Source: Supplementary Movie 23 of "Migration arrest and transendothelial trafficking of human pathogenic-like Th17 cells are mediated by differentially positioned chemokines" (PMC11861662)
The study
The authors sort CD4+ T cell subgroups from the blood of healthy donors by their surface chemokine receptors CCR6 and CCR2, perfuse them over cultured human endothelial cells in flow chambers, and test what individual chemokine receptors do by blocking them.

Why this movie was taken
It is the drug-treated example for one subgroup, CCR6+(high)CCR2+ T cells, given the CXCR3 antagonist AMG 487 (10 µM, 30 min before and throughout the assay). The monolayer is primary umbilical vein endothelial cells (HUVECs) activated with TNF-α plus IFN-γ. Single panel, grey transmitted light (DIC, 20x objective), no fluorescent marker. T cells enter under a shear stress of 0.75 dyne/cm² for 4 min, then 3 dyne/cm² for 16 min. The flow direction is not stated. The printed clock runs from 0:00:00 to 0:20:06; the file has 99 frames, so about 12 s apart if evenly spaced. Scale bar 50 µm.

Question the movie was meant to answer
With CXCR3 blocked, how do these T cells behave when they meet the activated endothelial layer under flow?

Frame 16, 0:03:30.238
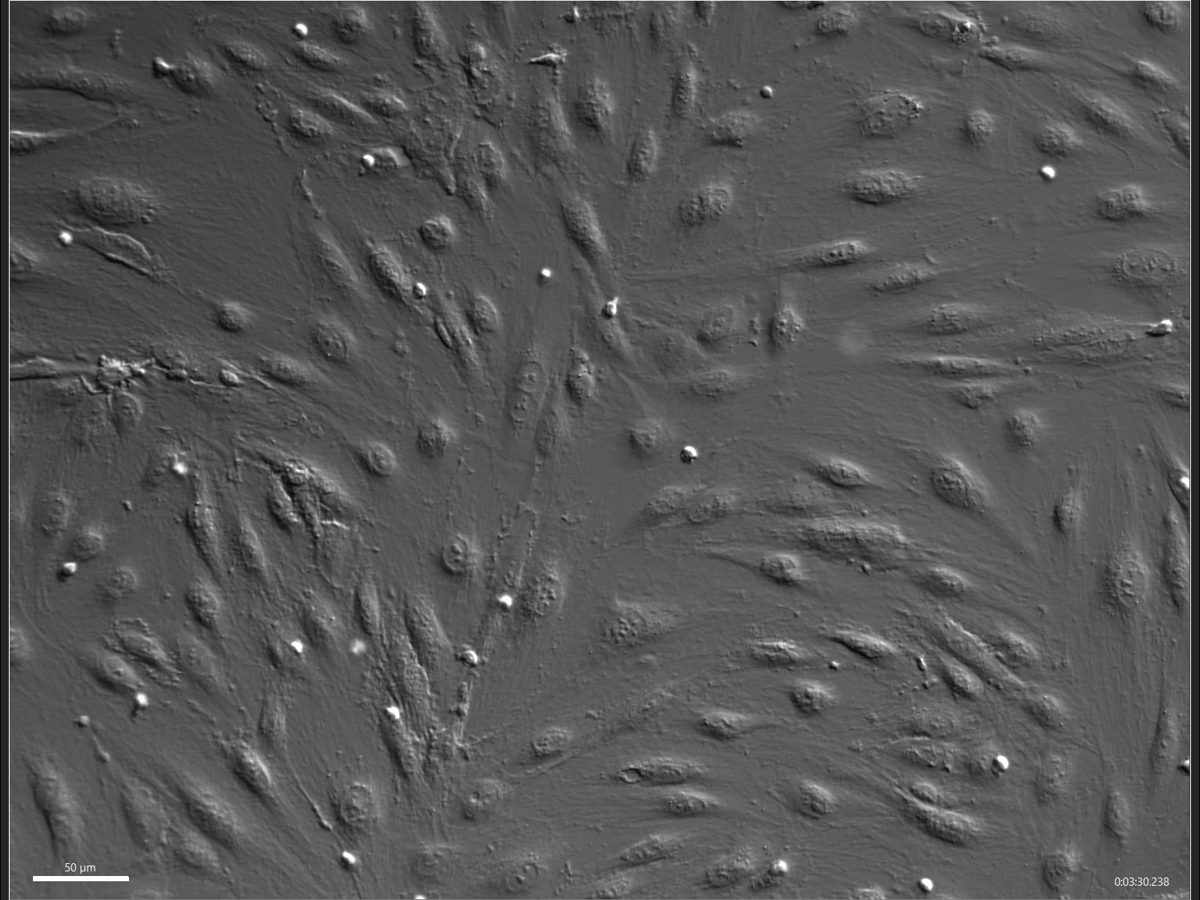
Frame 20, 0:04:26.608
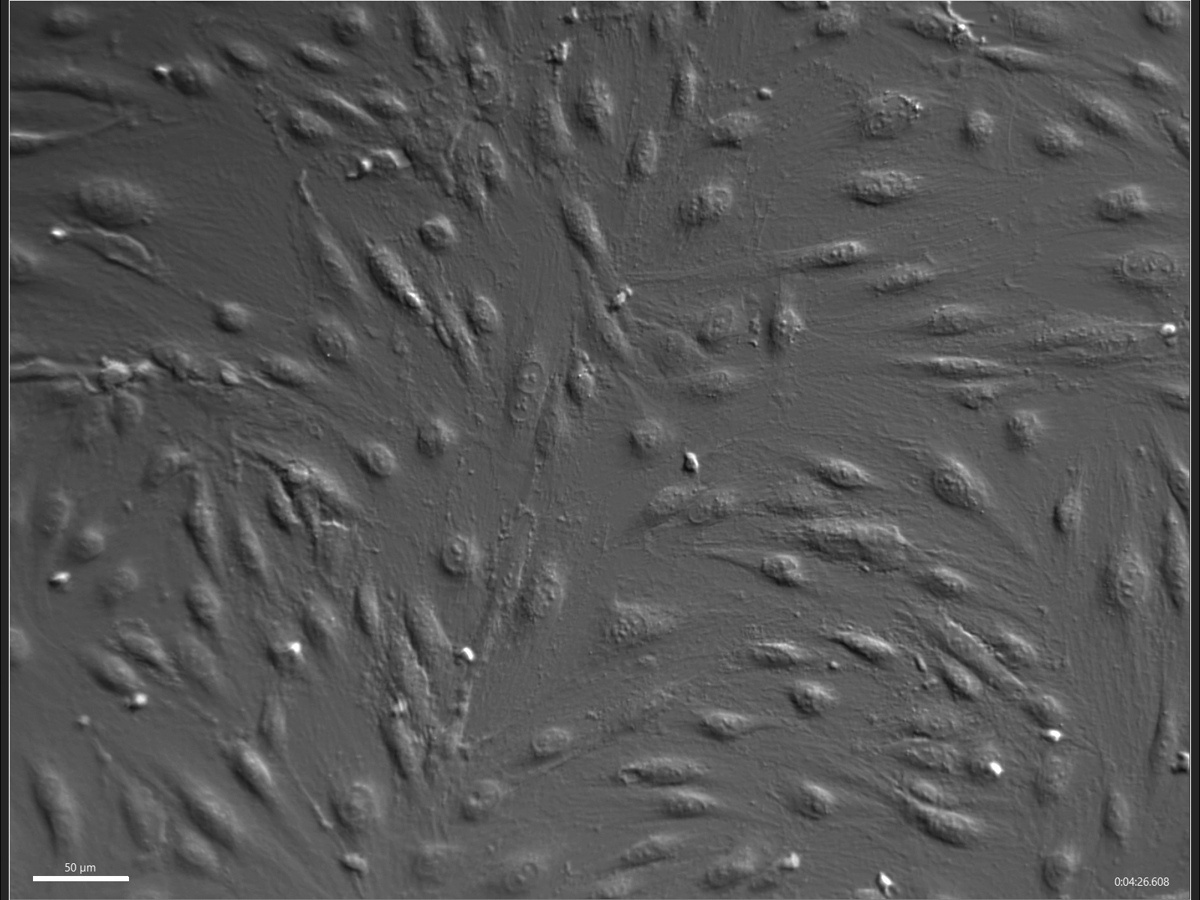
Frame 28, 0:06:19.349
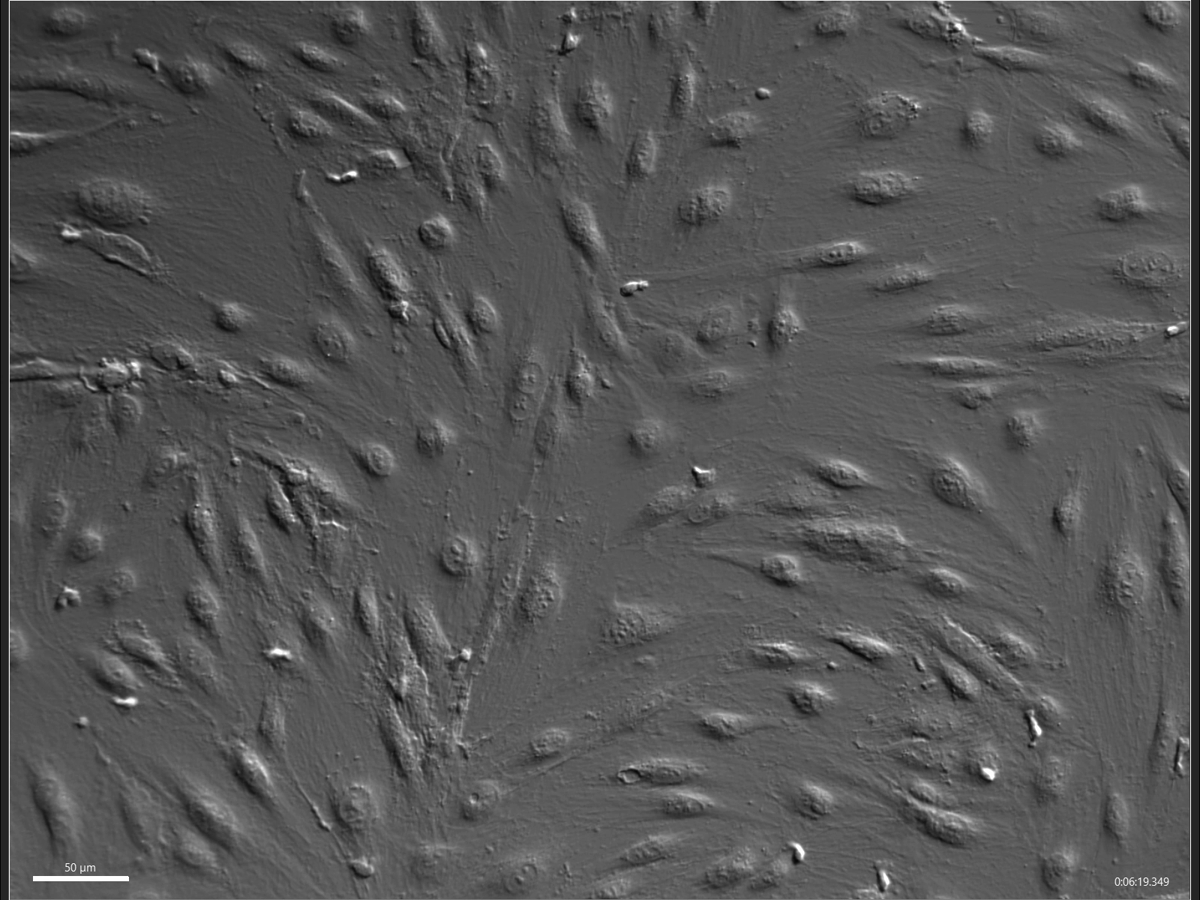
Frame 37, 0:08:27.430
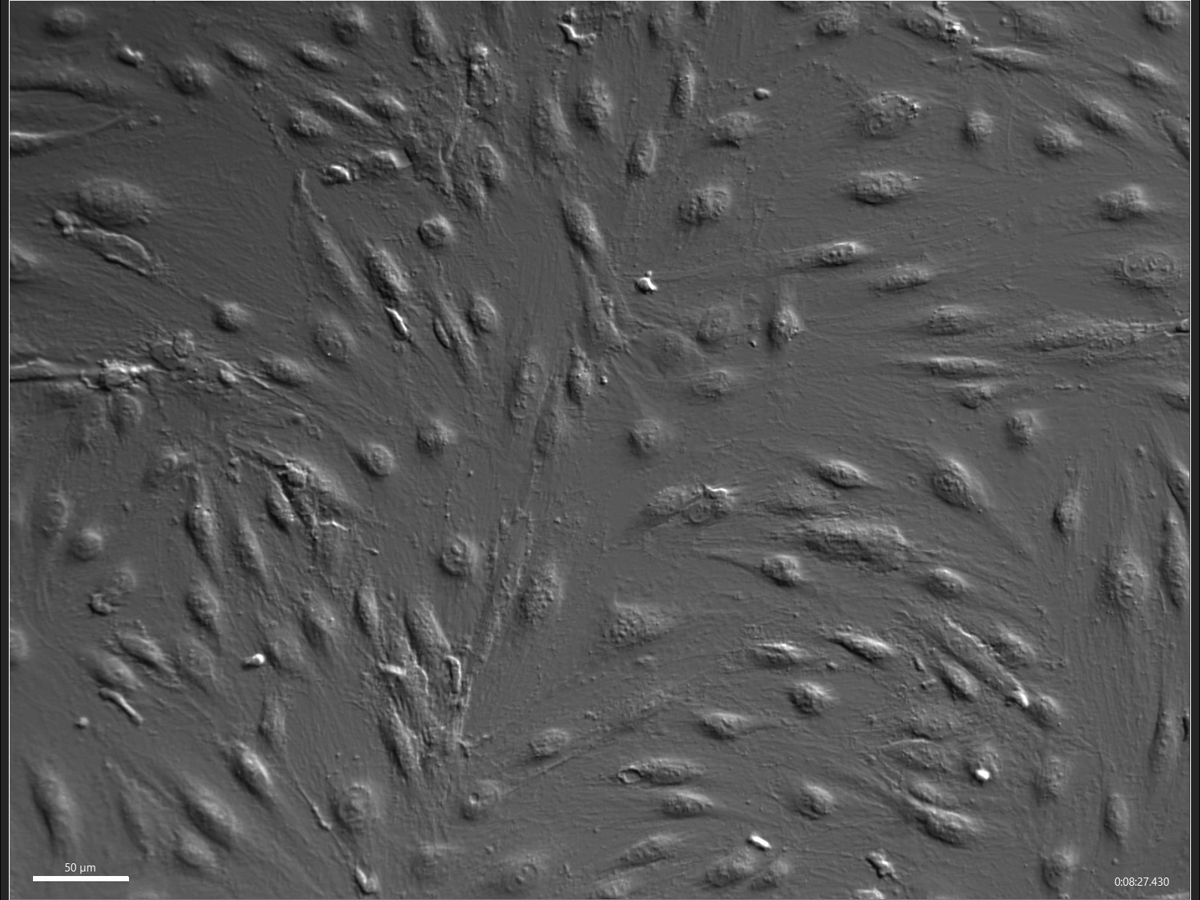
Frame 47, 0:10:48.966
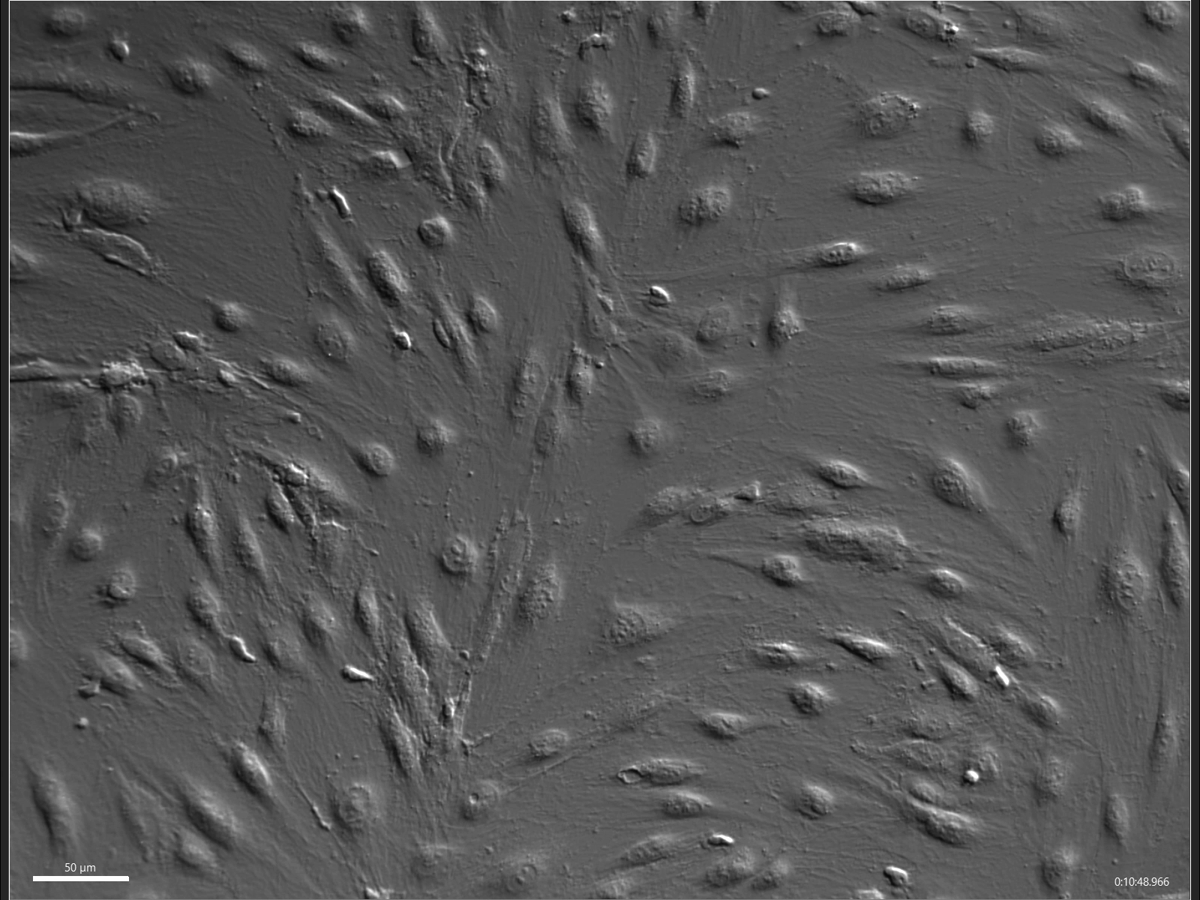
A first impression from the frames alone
One T cell fades twice around the shear step, then runs about 75 µm almost straight and slows to a near stop beside nuclei. Following position across the contact sheets, the cell that landed on the granular elongated HUVEC by about frame 15, dimmed around the shear step and again near 6:05, and re-brightened from 6:33 appears to be the same cell later described as the bright elongated glider and then the bar. Between frames 34 and 93 it moves about 75 µm in nearly one direction. Speed falls from roughly 10 µm/min (frames 45-59) to about 5 µm/min (59-76), and it then barely advances. The notes treat these as separate episodes and stress reversible flattening and varied directions. As one life history, it suggests a sheltered or partly inserted phase, then persistent polarised migration, then a stop. Inference: the slowing could be a stop signal, integrin strengthening, or the search for an exit site. Distances are read from the scale bar on reduced images.

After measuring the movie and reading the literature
One T cell crawls, then slows at the end
One T cell, followed from landing to the end, dimmed and brightened again, crawled about 78 µm across the blood-vessel cells in 12 minutes and slowed in the last minute and a half, which is most simply ordinary crawling, although the movie cannot show whether it briefly slipped partly underneath.

What cannot be tested comes first. This is unlabelled DIC without depth, so whether the cell lay above or partly beneath the HUVECs while dim is unknown. Nothing here tests a stop signal, integrin strengthening or CXCR3, and the fullest form of the story rests on one cell.

The first reader's stitching is right. Consecutive frames and tracking follow one T cell from frame 13 to 99 without a swap. Between frames 34 and 93 it moves 78 µm net, nearly straight.

The fading is partly right. Frames 19-20 are blurred over the whole field, so that minimum is unreliable. Sharp frames 21 and 27 confirm loss of the bright cap, with saturated area 0 at 6:05 and about 20 µm² again by frames 45-47. The cell kept moving at about 6 µm/min meanwhile. I first thought spreading explained this. A check went against that: area is 96 µm² when dim and 104 in the bright run, while peak and contrast are lower when dim. Tilt, flattening or the granular HUVEC behind it could still do so, but so could partial insertion, which I raise to about 20%. A detector that finds this cell also flags 6 of 12 other tracks; by eye 4 of 12 are T cells that dim and partly return, and only one of those four regains over 60% of its bright level.

The stop is mostly wrong. Frames 86-99 cover only 9 seconds. In real time the cell goes from 9-12 to 4-5, up to 8, and then to about 2 µm/min for the last minute and a half. That slowing is real and strong: the last window is 0.17 of its fastest, matched by 3 of 12 other tracks, one debris and one hardly moving; 8 of 12 end below half their own fastest. One untreated cell in Movie 5 also runs fast and is slower at the end, without full dimming. The full sequence was not found in the other movies, where only that one cell was followed by hand.

The best reading, about 75%, is ordinary luminal crawling by a T cell that had not crossed when recording ended. Figs 4 and 5 plot only rolling, arrest and TEM, and Fig. 8 draws no measured crawl; Methods score TEM by darkening. Crawling, exit and slower crawling beneath the endothelium are described in PMC5810271, and spreading, probing and slowing in PMC4657048. What is left as new is a single unlabelled track.

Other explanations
1) Partial insertion under or between HUVECs, then re-emergence: about 20%, untested. For: lower peak and contrast at the same area as in the bright run; dimming on one granular HUVEC; reverse TEM is discussed in PMC5810271. Against: edges persist, though HUVEC texture may supply some of them; motion continues at 6.2 µm/min.

2) Two different cells: below 2%.

3) Defocus alone: about 3%. It explains frames 19-20 only.

4) Stop signal, integrin strengthening or exit-site search as the cause of the late slowing: compatible with the leading reading and with rival 1, not tested. The late slowing is deeper than this cell's earlier pause (1.7 against 3.6 µm/min) but lasts only about 1.5 min.

5) Passive drift with flow: unlikely; neighbours B, C and D go different ways, but flow direction was not determined.

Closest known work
PMC5810271 (opened), nearest: T cells under flow by DIC plus IRM every 20 s for 30 min; luminal crawling, TEM, then subendothelial crawling with larger area and lower speed; notes reverse TEM. Same: crawling and exit sequence. Different: IRM shows depth. Left as new: only one unlabelled track in an AMG 487 movie.

PMC4657048 (opened; review): spreading, lateral migration, probing protrusions, slowing with a transmigratory cup. Same sequence; mechanism untested here.

PMC10204262 (opened): human Th1/Th1* cells scored as probing, crawling and diapedesis under flow on brain endothelium. Same class of behaviour, different endothelium.

PMC11861662 (source, opened): no tracks in the parts read.

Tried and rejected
(a) Identity swap: rejected. (b) Median-subtracted bright area did not show the 6:05 dip (29-37 µm² in frames 24-30); raw saturated area did. (c) My first dip detector started at frame 22, inside the dip, and missed the target cell; re-run from frame 17 it found it. (d) Its Movie 19 count (11 of 28) includes tracker jumps onto HUVECs and is not used. (e) 'Slowest window below half the fastest' is met by all tracks in all three movies (22/22, 35/35, 41/41), so it does not discriminate; replaced by last-window speed. (f) 'Spreading explains the dimming': weakened, since area is as large in the bright run. (g) Treated-versus-control median speeds (5.3, 4.1, 3.7 µm/min) not interpreted: display and texture differ and tracks include fragments. (h) A check printed no counts.

